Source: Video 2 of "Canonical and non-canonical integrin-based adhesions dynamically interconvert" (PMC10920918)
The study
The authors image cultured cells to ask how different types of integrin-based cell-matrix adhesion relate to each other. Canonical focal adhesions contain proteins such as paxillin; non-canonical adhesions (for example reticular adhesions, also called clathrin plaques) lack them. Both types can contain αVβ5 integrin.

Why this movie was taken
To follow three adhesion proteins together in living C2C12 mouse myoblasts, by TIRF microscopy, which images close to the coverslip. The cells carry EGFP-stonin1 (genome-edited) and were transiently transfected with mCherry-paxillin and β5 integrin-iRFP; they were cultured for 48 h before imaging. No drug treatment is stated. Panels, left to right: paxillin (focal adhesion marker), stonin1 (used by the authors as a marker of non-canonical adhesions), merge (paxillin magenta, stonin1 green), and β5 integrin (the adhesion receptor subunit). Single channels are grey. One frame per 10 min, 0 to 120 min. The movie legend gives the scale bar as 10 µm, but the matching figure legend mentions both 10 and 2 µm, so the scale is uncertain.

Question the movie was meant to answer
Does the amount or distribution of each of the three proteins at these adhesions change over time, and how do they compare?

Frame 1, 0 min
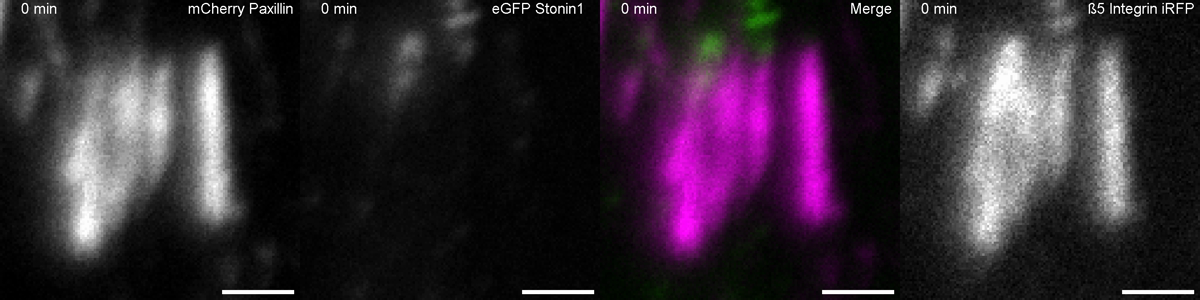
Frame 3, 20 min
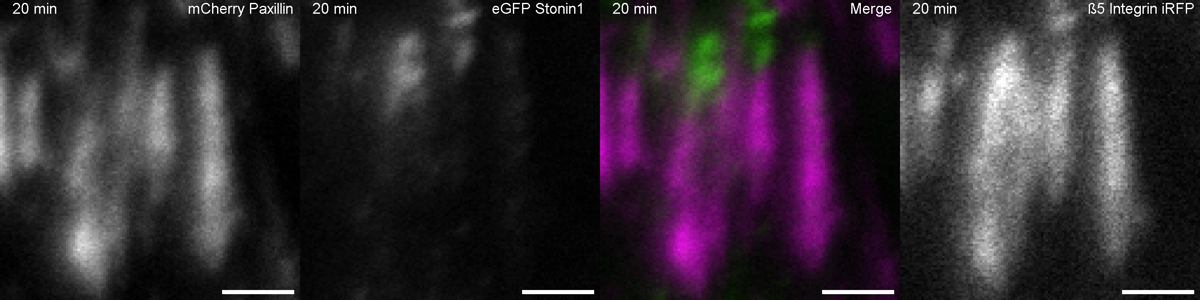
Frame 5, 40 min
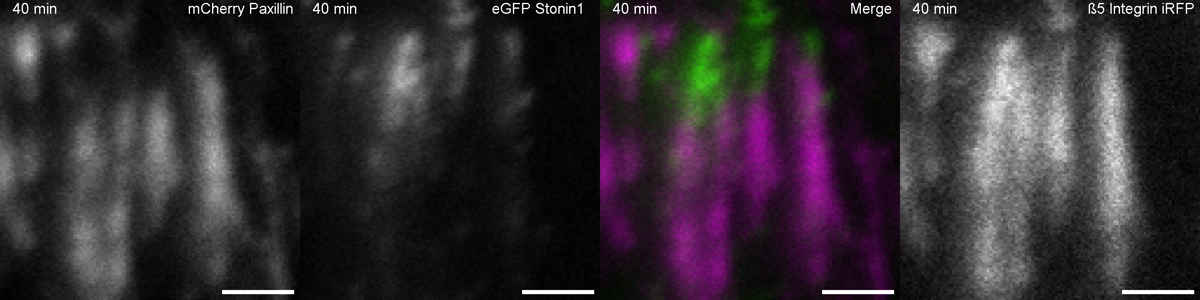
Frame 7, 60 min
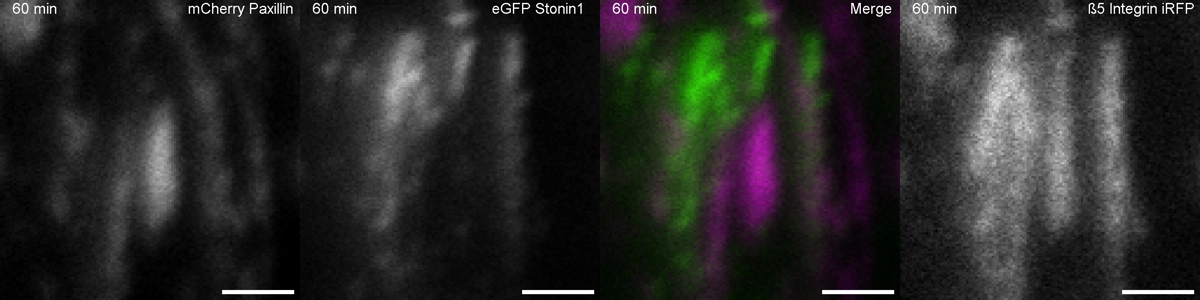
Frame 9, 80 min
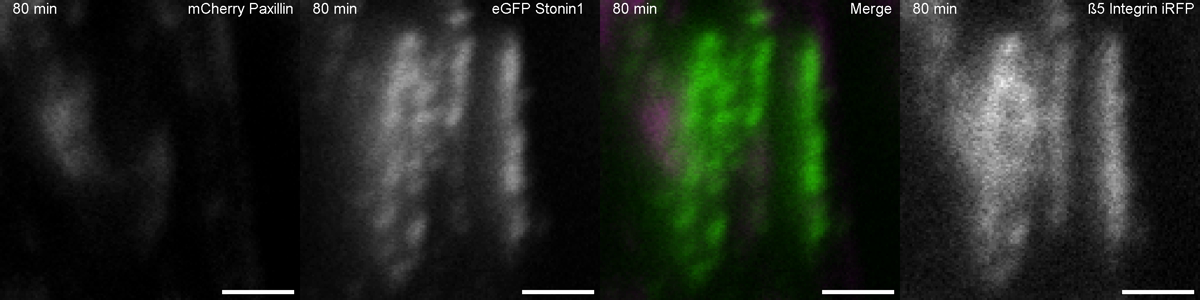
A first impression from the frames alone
Exchange of paxillin for stonin1 on a retained β5 platform starts at one end while the other end still grows. Seen: paxillin thins from the near end while stonin1 advances over retained β5 integrin, first in the cluster (10-40 min) and then in the bar (30-80 min). The far ends meanwhile gain paxillin and β5 until about 40 min. One adhesion therefore holds growing, steady and converting zones at once. Established: focal adhesions can grow or slide directionally under actomyosin tension, and stonin1 can gather on disassembling focal adhesions. Inference: a tension gradient along the adhesion, or seeding by the stonin1 contacts already at the near end, sets the direction. The frames cannot separate these.

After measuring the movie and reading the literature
Adhesion converts from one end while sliding
In three neighbouring adhesions of one cell, paxillin is lost first at one end while the other end still lengthens, and stonin1 then fills the integrin left behind, which is the sliding-adhesion conversion the source paper already describes.

Cause could not be tested: the field has no actin, cell outline, force or perturbation data, and no other movie follows this conversion in all three channels (0 of 3). Everything measured comes from three neighbouring tracks in one field.

Focal adhesions can slide, losing material at the outer end and gaining it at the inner end. The question was whether these adhesions exchange paxillin for stonin1 from one end while the other still grows.

For paxillin, yes in 3 of 3 tracks. The top third is half lost 16, 37 and 25 min before the bottom third in the bar, middle streak and cluster, across 15 line placements each. Meanwhile the bottom edges lengthen by 30-40 pixels in 3 of 3, until 30 min in the bar and cluster and 60 min in the middle streak, with beta5 integrin extending too. The stonin1 image barely moves, so this is not drift.

For stonin1, the front is clear in 1 of 3: the cluster (26 min lag). It is weak in the middle streak. In the bar the half-rise has no order; subtracting background on both flanks reveals a near-first onset of 11-15 min at 20-30% of the rise, about one frame, fading to 3.5 min at half-rise. The first reader's clean sweep there depends on an absolute threshold. Also against a simple sweep, the first 20-30% of the bar's paxillin loss is nearly synchronous. Beta5 is retained but dims by about a third on the display before partly recovering, with initial saturation, and it tracks paxillin closely enough that bleed-through cannot be excluded.

The best explanation is sliding with takeover of the scaffold left behind, plus a later loss of paxillin everywhere. That the top is the cell's outer end is inferred. Tension and seeding are both untested; contractility is known to bias beta5 toward focal adhesions, and Stonin1 was known to accumulate as paxillin fades.

The source paper is the nearest known work. Its text describes peripheral disassembly, internal elongation, intact beta5 and progressive stonin1 association. Fig. 5f and Supplementary Fig. 11a, with endogenous beta5 and swapped colours, show the same polarity; Fig. 5b does not clearly. Supplementary Fig. 10 shows de novo formation instead. For this movie type the paper plots whole-adhesion averages.

The finding is real for paxillin and far-end growth, overstated for stonin1 in the bar, and in substance already published in the source paper. What remains new is only the timing along three tracks.

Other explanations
1) Seeding by stonin1 contacts at the near end (about 15-20% as a contributor; untested). For: stonin1 is there at 0 min and the cluster front starts from it. Against: the bar has little order, and those contacts may simply be earlier converted portions.
2) Tension gradient (plausible, untested). For: high contractility favours beta5 in focal adhesions, low tension flat clathrin lattices (PMC9234671); Stonin1 patches partly overlap vinculin after brief blebbistatin (PMC4600748). Against: no force data here.
3) Bleaching, focus or TIRF angle (<5% for the polarity). Against: opposite trends at the two ends, new paxillin patches at upper left at 40-60 min and at left at 70 min, normalised half-times. They may contribute to the overall decline of paxillin and beta5, and a uniform decline could contribute to the bar's synchronous early loss.
4) mCherry bleed into the iRFP panel (about 20-25% for some of the beta5 gained at far tips; not excluded). Beta5 tracks paxillin with coefficients 0.5-0.9 in separate structures. Against it explaining everything: Fig. S11a with different dyes, and beta5 persists after paxillin is gone.
5) Overlapping separate adhesions at this blur (about 15%, cluster mainly).

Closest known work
Nearest: PMC10920918 (source, opened), same phenomenon, described for focal adhesions becoming migratory retraction fibres; left as new is only the end-to-end timing in three tracks of Movie 2, which the paper presents as RA/plaque conversion.
PMC4600748 (opened, passages): live TIRF, Stonin1 accumulates as paxillin fades in disassembling focal adhesions; no along-adhesion order in the passages read.
PMC11217342 (opened, passages): induced centripetal focal-adhesion sliding after a local myosin-II burst; no stonin1 in the passages read.
PMC9234671 (opened, passages): contractility sets beta5 in focal adhesions versus flat clathrin lattices; no conversion along one adhesion in the passages read.
PMC4846324 (opened, passages): loss of traction recruits Dab2/clathrin to beta3 clusters; different integrin and adaptor.
PMC10225744 and PMC8007706: search abstracts only.

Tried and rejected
Drift as cause of far-end growth: rejected, stonin1 registration is stable while beta5 shifts about 4.8 px between 0 and 10 min. Absolute stonin1 threshold as proof of a front in the bar: rejected. Wholly simultaneous stonin1 in the bar: also narrowed, since flank subtraction reveals an onset lag of about one frame. New far territory losing beta5 and failing to convert: rejected; beta5 falls 89 to 57 in new and 154 to 124 in old territory, with late stonin1 51 and 134. Beta5-paxillin regression could not separate bleed-through from co-assembly. Movie 3 as a sliding test: mean paxillin in the left adhesions barely changes and there is no stonin1 panel. Not runnable here: other cells, actin/traction, myosin inhibition, single-label bleed-through controls.

